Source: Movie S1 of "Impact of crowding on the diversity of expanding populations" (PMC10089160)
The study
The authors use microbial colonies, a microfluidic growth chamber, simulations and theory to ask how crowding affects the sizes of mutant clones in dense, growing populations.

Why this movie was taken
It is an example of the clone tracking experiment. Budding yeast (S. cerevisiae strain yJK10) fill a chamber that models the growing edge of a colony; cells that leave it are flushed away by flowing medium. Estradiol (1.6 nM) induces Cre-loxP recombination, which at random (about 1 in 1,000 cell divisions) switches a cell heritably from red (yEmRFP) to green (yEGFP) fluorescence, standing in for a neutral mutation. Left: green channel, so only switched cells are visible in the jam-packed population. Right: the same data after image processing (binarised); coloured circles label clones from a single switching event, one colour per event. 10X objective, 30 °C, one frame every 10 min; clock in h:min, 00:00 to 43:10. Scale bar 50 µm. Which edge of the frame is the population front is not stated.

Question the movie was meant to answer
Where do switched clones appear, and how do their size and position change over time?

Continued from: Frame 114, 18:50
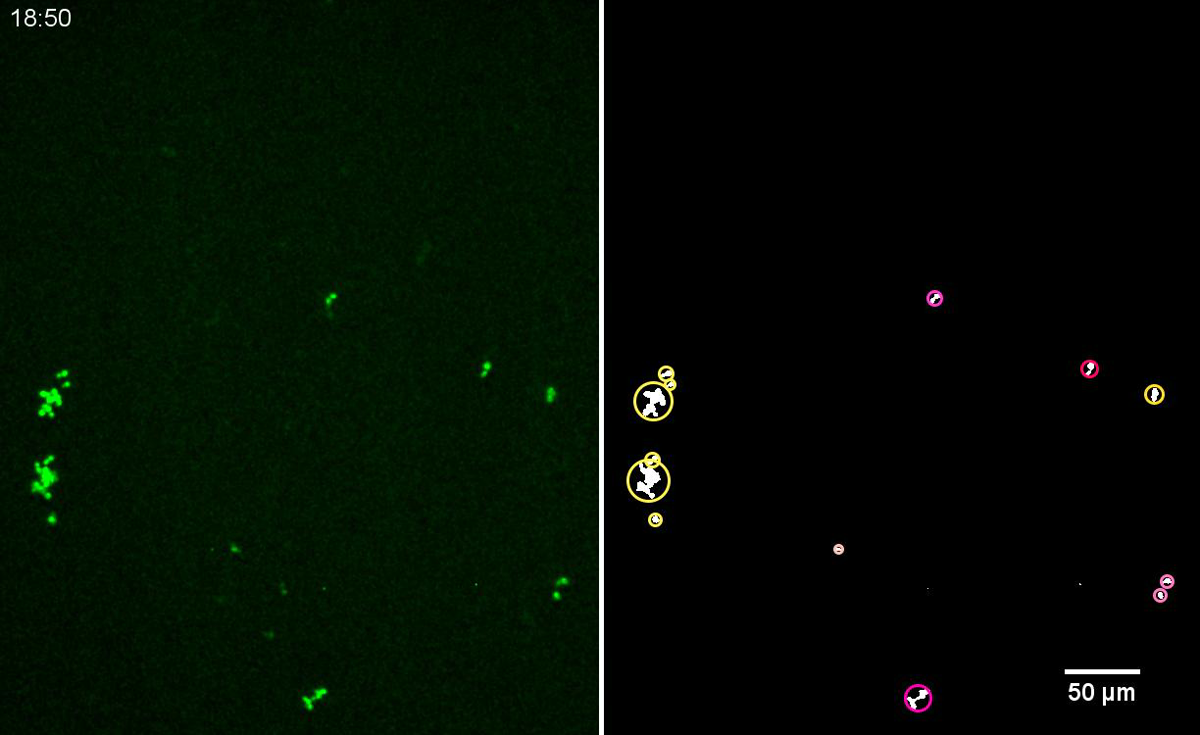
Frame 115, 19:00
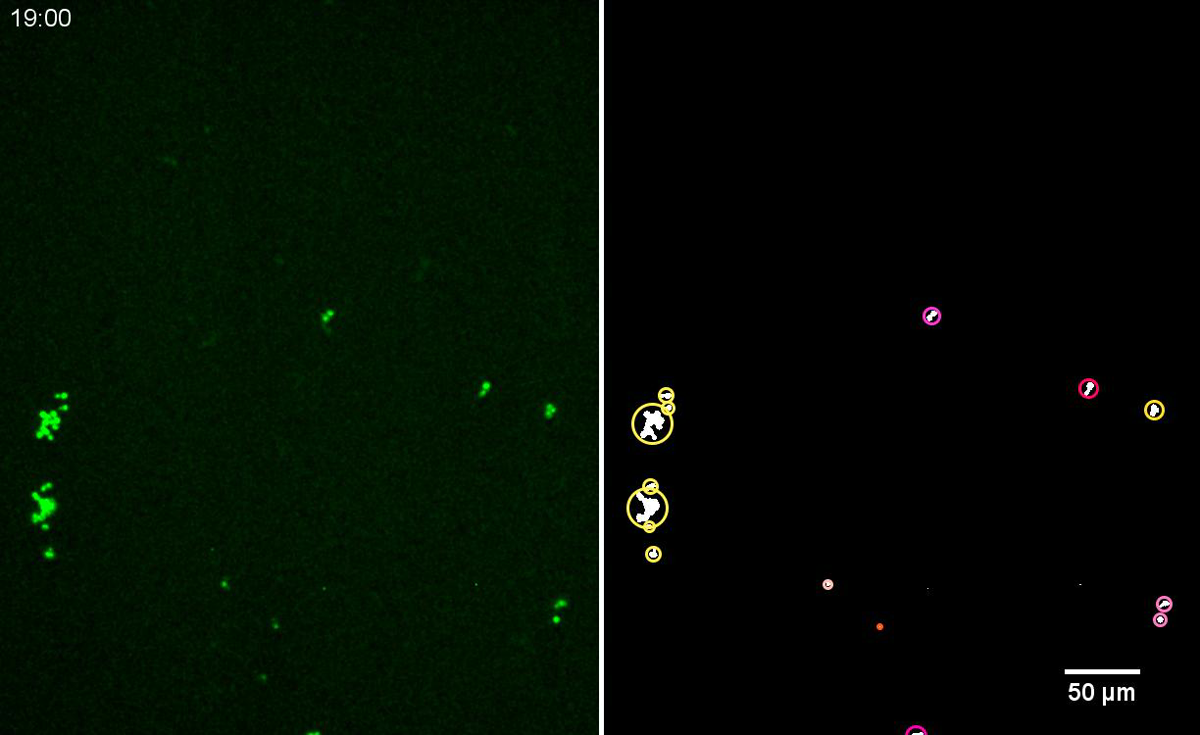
The crowd is now expelling the large downstream clone, which is mostly past the lower edge. It leaves without clear growth over the last few frames, so its size was largely set upstream. A faint cell close behind the exit is marked for the first time, but it was already visible and drifting at 18:50. Its switch therefore came earlier, and it will probably leave as one or two cells.

The lower cluster of the pair's clone keeps fragmenting. Its trailing tip is still separate, a second piece is marked at its downstream side, and the leading cell pulls ahead from about 26 to 31 µm. No cells appear lost, so unswitched neighbours are probably opening these gaps.

Speed rises from about 39 µm/h near the back to 174 µm/h near the exit. That implies a doubling time near 1.7 h if growth is uniform, but over one frame interval it may reflect uneven flow rather than faster division. Far-side clones still lag.

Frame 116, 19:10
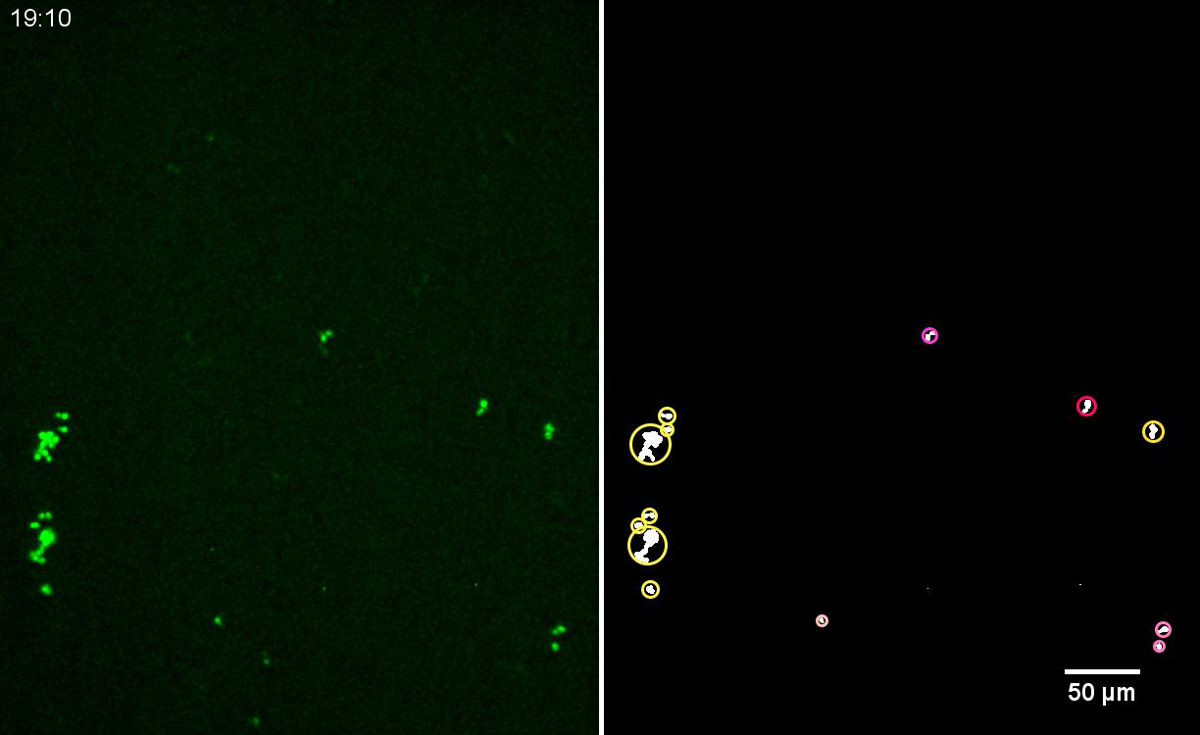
The front has now taken the large downstream clone completely. An uncircled faint cell reaches the exit behind it, and the weak cell marked at 19:00 drops below threshold while remaining visible. If these are recent switches, some of the smallest clones will leave unrecorded because yEGFP accumulates more slowly than the crowd carries them out.

The lower cluster of the pair's clone is being pulled apart along the flow. Its trailing arm now detaches beside the earlier shed tip, and the core narrows to a bent strand. From the upper core to the leading cell, the clone stretches from about 87 to 96 µm with no clear gain in cells, as expected if unswitched neighbours fill the gaps.

Descent rises from about 30 µm/h near the back to 170 µm/h near the exit, a doubling time near 1.9 h if growth is uniform. Far-side clones still lag.

Correction: the downstream piece marked separately at 19:00 appears to have rejoined the cluster, so that break did not last.

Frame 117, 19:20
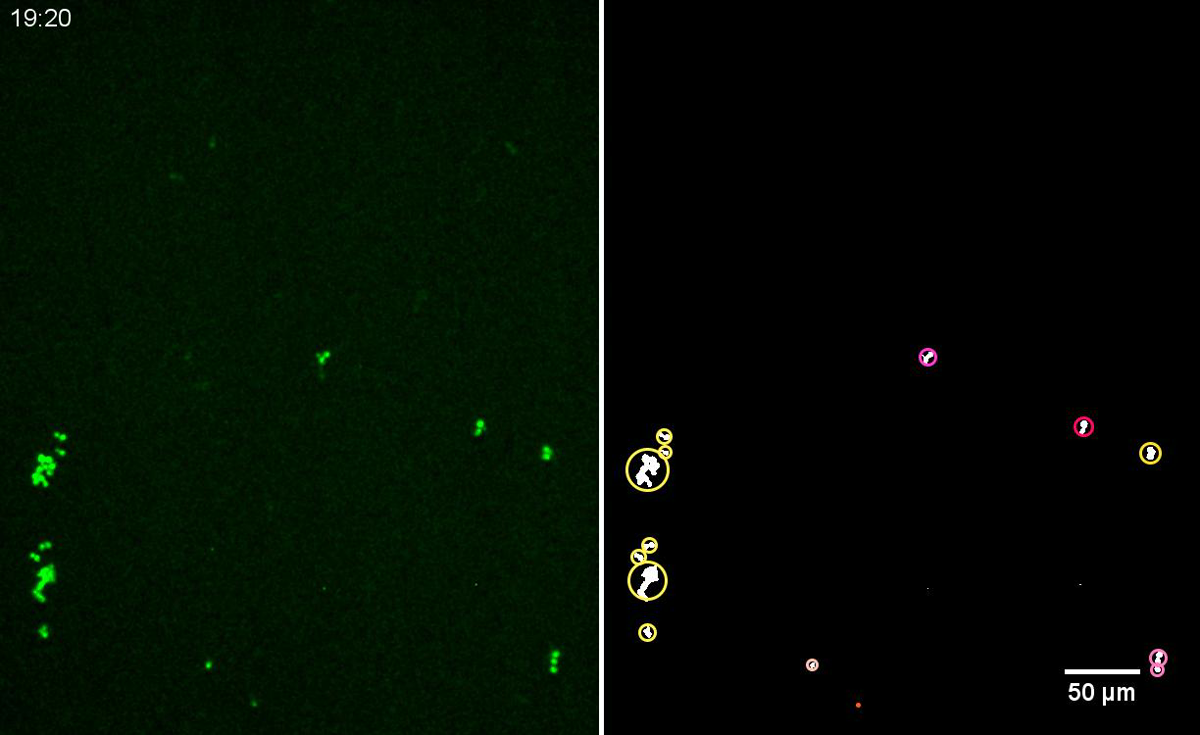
The crowd is stretching the pair's clone along the flow without clearly adding to it. From the upper core to the leading cell it lengthens from about 97 to 109 µm, and the leading cell moves from about 29 to 35 µm ahead of the lower core, whose bent strand straightens. All the earlier fragments persist and no new break appears, so unswitched cells are probably filling the widening gaps.

Descent rises from about 25–35 µm/h near the back to about 175 µm/h near the exit, a doubling time near 1.6 h if growth is uniform, though one interval cannot separate faster growth from a surge in flow.

On the far side, speed barely rises downstream, from about 87 to 95–115 µm/h. Weaker stretching there may explain why its two-part clone closes up, from about 11 to 8 µm, into a column of three bodies. Fragment spacing therefore also depends on local rearrangement.

The uncircled faint cell has left; the weak cell behind it just regains threshold near the exit.

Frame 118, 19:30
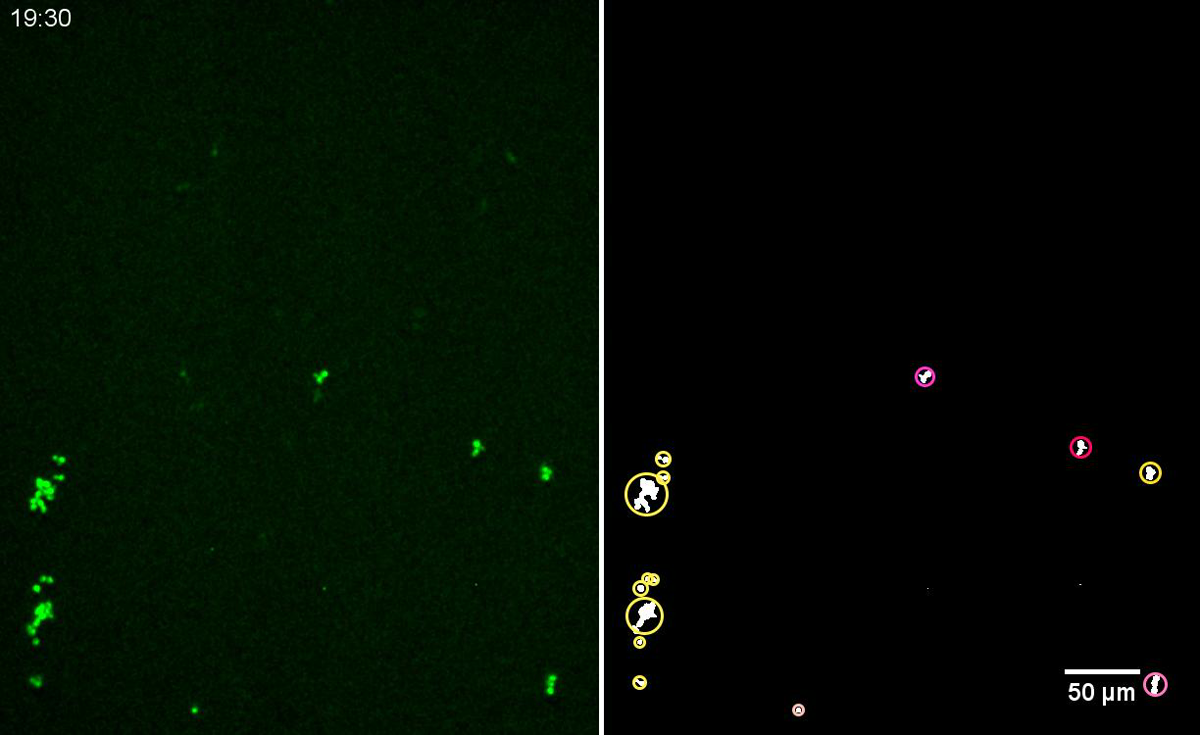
The crowd is now tearing the downstream half of the pair's clone apart faster than the clone visibly grows. From upper core to leading cell it stretches from about 110 to 127 µm, most of all at the front, where the leading cell pulls from about 35 to 45 µm ahead of the lower core. The tip of the lower core's strand breaks off into that gap, and two already visible trailing cells separate enough to be marked individually.

Descent rises from about 40 µm/h near the back to about 200 µm/h at the leading cell, but only to about 97 µm/h on the far side. The weak cell near the exit slides about 10 µm toward the pair's side, whereas the far-side column barely moves sideways. Sideways inflow there probably adds to local growth in driving cells out.

Correction: the 1.6–1.9 h doubling times I read from that side's speed gradient ignored this sideways flow and probably overstate growth.

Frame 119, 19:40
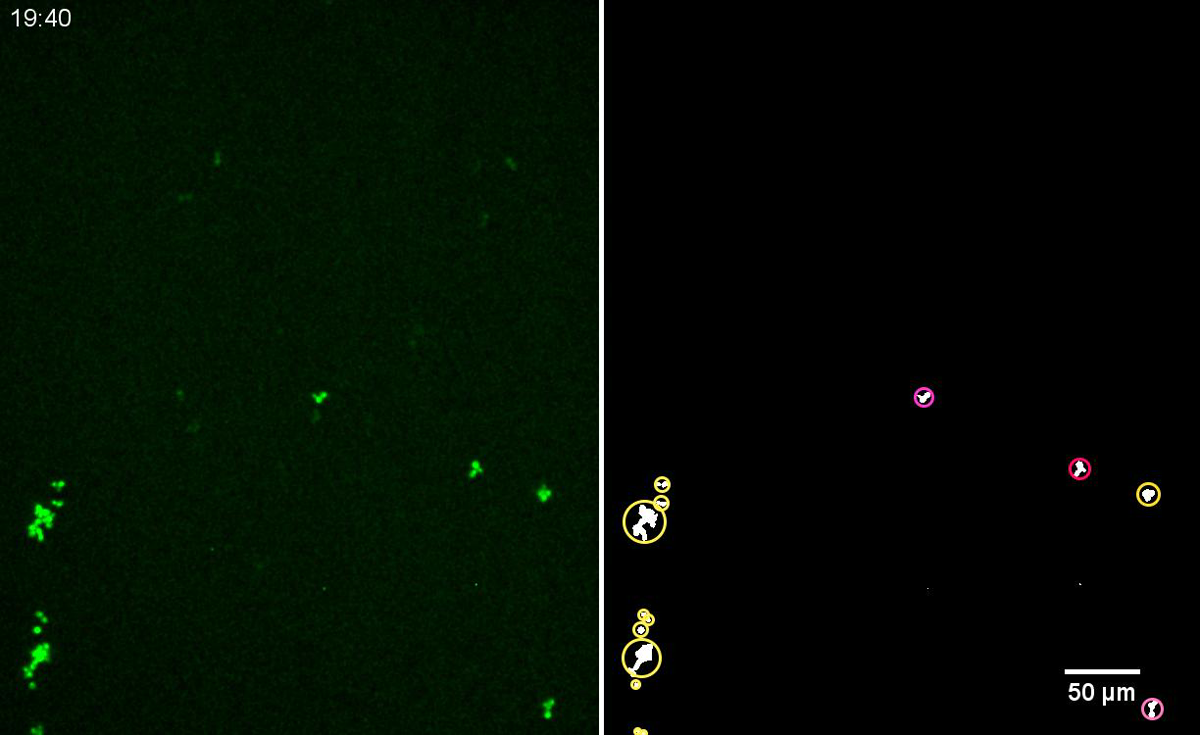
The front is now reaching the pair's clone: its leading cell, visible as two small bodies, is crossing the lower edge while the cores remain inside. This clone therefore leaves piece by piece rather than all at once. The weak cell near the exit has gone, having left still at single-cell scale.

From upper core to leading cell, the clone stretches from about 125 to 140 µm with no clear gain in cells and no new break. It has lengthened by nearly half since 19:10, equivalent to a doubling time of about 1 h, faster than budding yeast usually divides even in rich medium (about 1.5 h). Growth alone therefore probably cannot account for this stretching, strengthening the case for an extra contribution from sideways inflow, though packing loosening near the exit could also help.

The far side fits that picture: its clones descend at 86–95 µm/h with their separation almost unchanged, about 140–142 µm, so new volume there probably escapes partly sideways.

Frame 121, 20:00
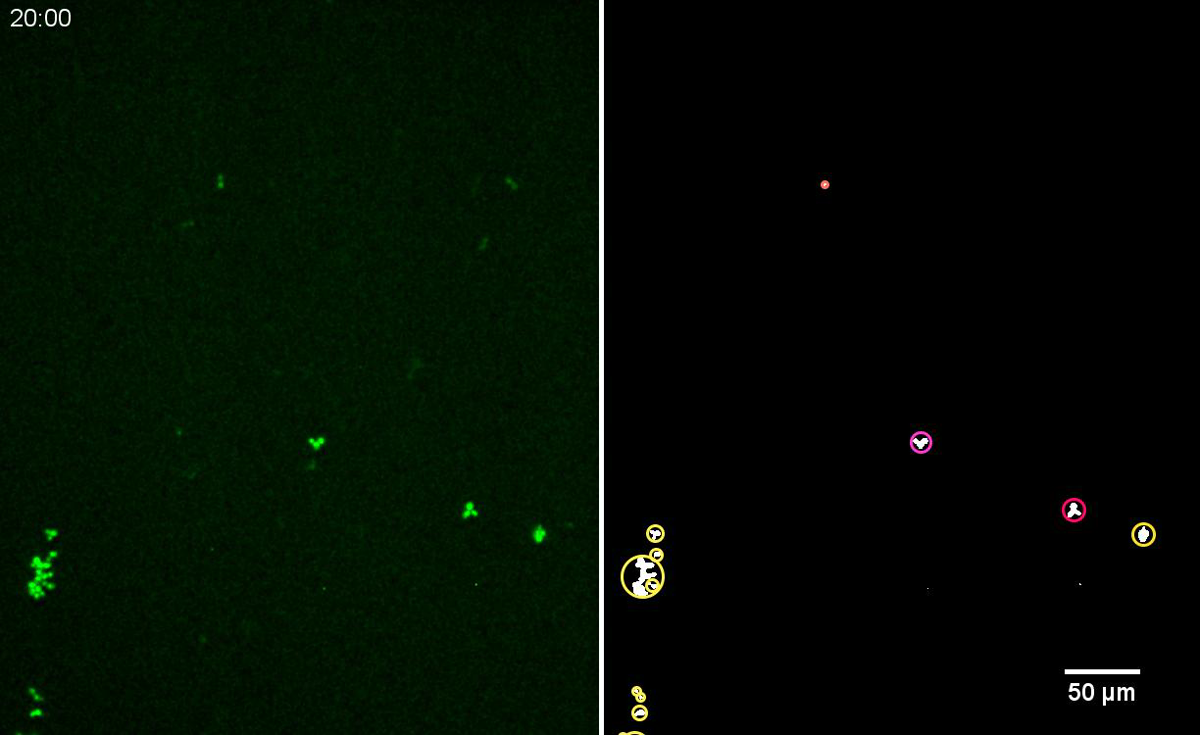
The front is now removing the lower half of the pair's clone. The leading cell has gone, the lower core is mostly past the lower edge and three small trailing bodies remain, while the upper core is still well inside. The far-side column also leaves, still only a few cells.

What remains keeps stretching: the upper core and the nearest trailing cell of the lower half move from about 63 to 80 µm apart, again faster than growth alone should allow. The upper core splits and largely rejoins, with one small piece still marked separately. At similar depth, the pair's side descends at about 100–110 µm/h, against 82–85 µm/h for far-side clones. These also slide 3–4 µm toward the pair's side, supporting weak sideways escape.

Near the back, a dim cell, probably with a bud, passes threshold at about 48 µm/h. Since speed must rise only three- to fourfold before exit, uniform growth would allow it only about two more doublings, so it will probably leave small.

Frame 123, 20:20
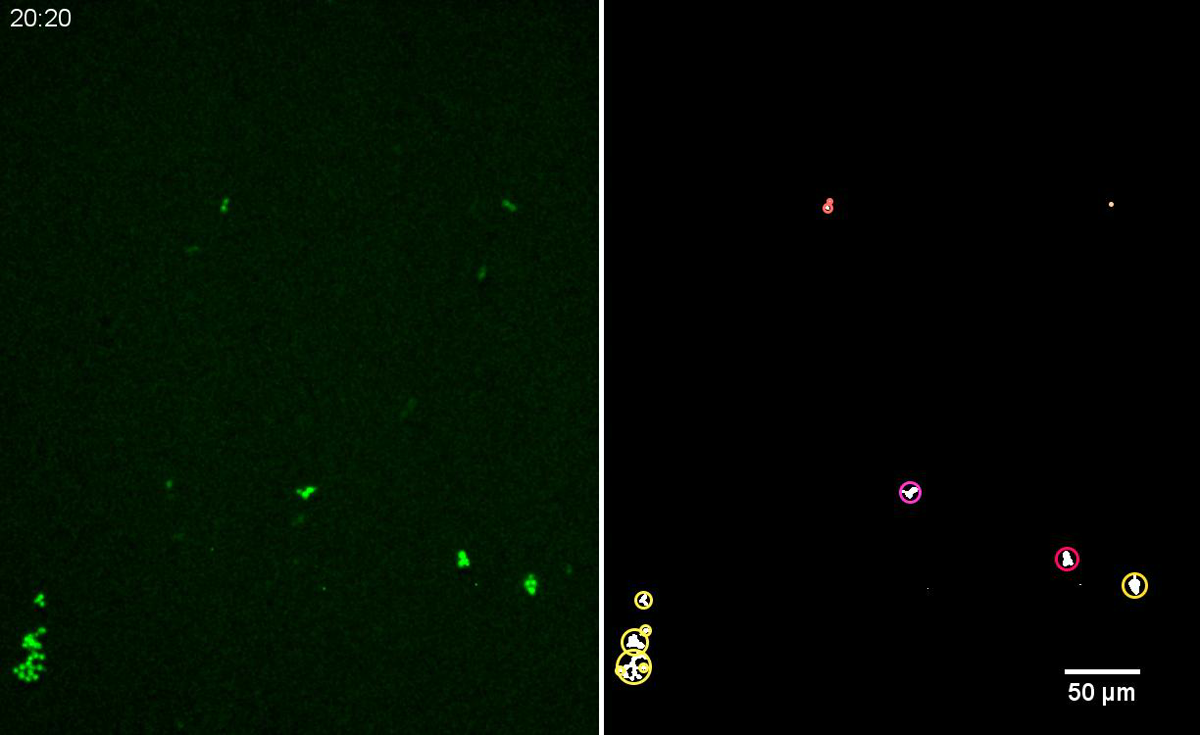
The front has taken the remaining lower-half pieces of the pair's clone by 20:10 and is now closing on the upper core. The core descends at about 155 µm/h, its trailing fragment at about 130 µm/h, so the surviving column lengthens from about 46 to 59 µm. By 20:20 the core has split into two adjoining bodies with more resolvable cells. Unswitched neighbours wedging in probably explain much of this, though some division is possible. The break may not last.

The mid-chamber and far-side clones rearrange without clear enlargement, descending together at about 100 µm/h.

Near the back, the dim cell's partner and a far-side spot, both already visible at 20:00, now pass threshold, again suggesting yEGFP accumulation.

Correction: downstream cells on both sides now drift similarly toward the pair's side, about 5–7 µm. Such uniform drift cannot converge cells there, so sideways inflow explains the stretching less well over this interval; uneven growth or looser packing near the exit remain possible.

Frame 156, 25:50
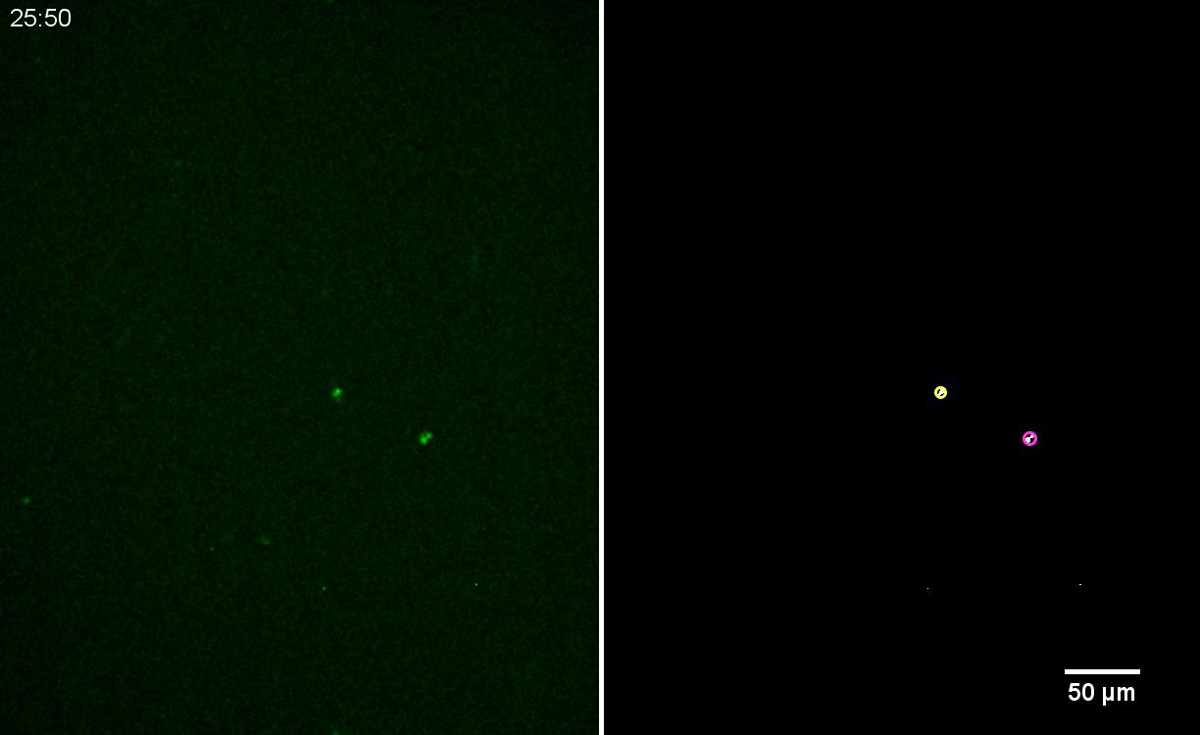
The front has now cleared every lineage present at 20:20, including the last of the upper core of the pair's clone, gone by 20:50. The dim cell near the back and its partner descend from about 50 to over 130 µm/h, remain together as a group and leave by 24:00, bearing out the prediction that they would exit small. Their area grows about fourfold, from 25 to 107 µm², or about two doublings in the three to four hours they spend in the crowd.

Switching continues, but no later clone becomes large. One marked at 22:40 leaves by 25:50 with a few cells. The two mid-chamber clones at 25:50, of perhaps two or three cells each, were faint upstream spots at 24:00, again consistent with slow yEGFP accumulation. Nothing bright now lies near the back, where only a rare early switch could found another large clone.

Clones' accelerations imply doubling times from about 1.5 to 3 h, slowest on the far side, so flow remains uneven even over hours. Marked downstream clones still drift toward the pair's side, but a few dim bodies farther upstream near that side now drift slowly away from it, so the sideways flow may be changing.

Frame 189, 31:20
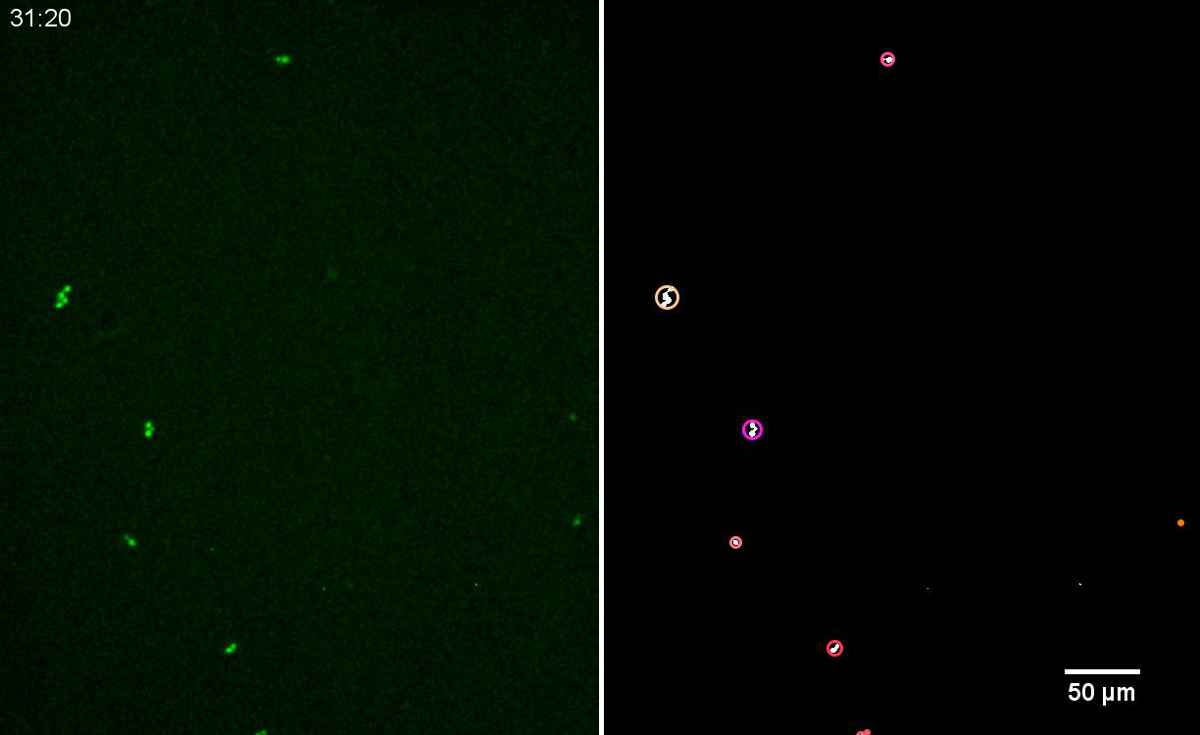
A new set of switched lineages is testing the birthplace rule, and depth is again setting clone size. The two mid-chamber clones descend at about 105–115 µm/h and leave by 27:40 with only a few cells. The clone farthest back along one side goes from a faint spot at 26:40 to a bright, bent cluster of perhaps four cells, while its speed rises from about 20 to 43 µm/h. Clones detected nearer the front stay at one to three cells, and one is now crossing the exit at about 145 µm/h.

Several of these were faint before being marked within about two hours of one another. They were already tens of micrometres apart, so they are probably independent switches.

The crowd's flow has changed sides. Clones where the earlier pair travelled now lag, at a given depth about a fifth slower than mid-chamber, and move 15–20 µm away from that side instead of toward it. A dark, immobile patch about 10 µm across has lain in the stream there since about 16:20 and fades by about 31:30; an obstruction there or at the outlet could divert the crowd, though the cause is not shown. The overall gradient still implies a doubling time near 2 h.

A new pair of bodies near the back descends at only about 13 µm/h, making it the best candidate for another large clone.

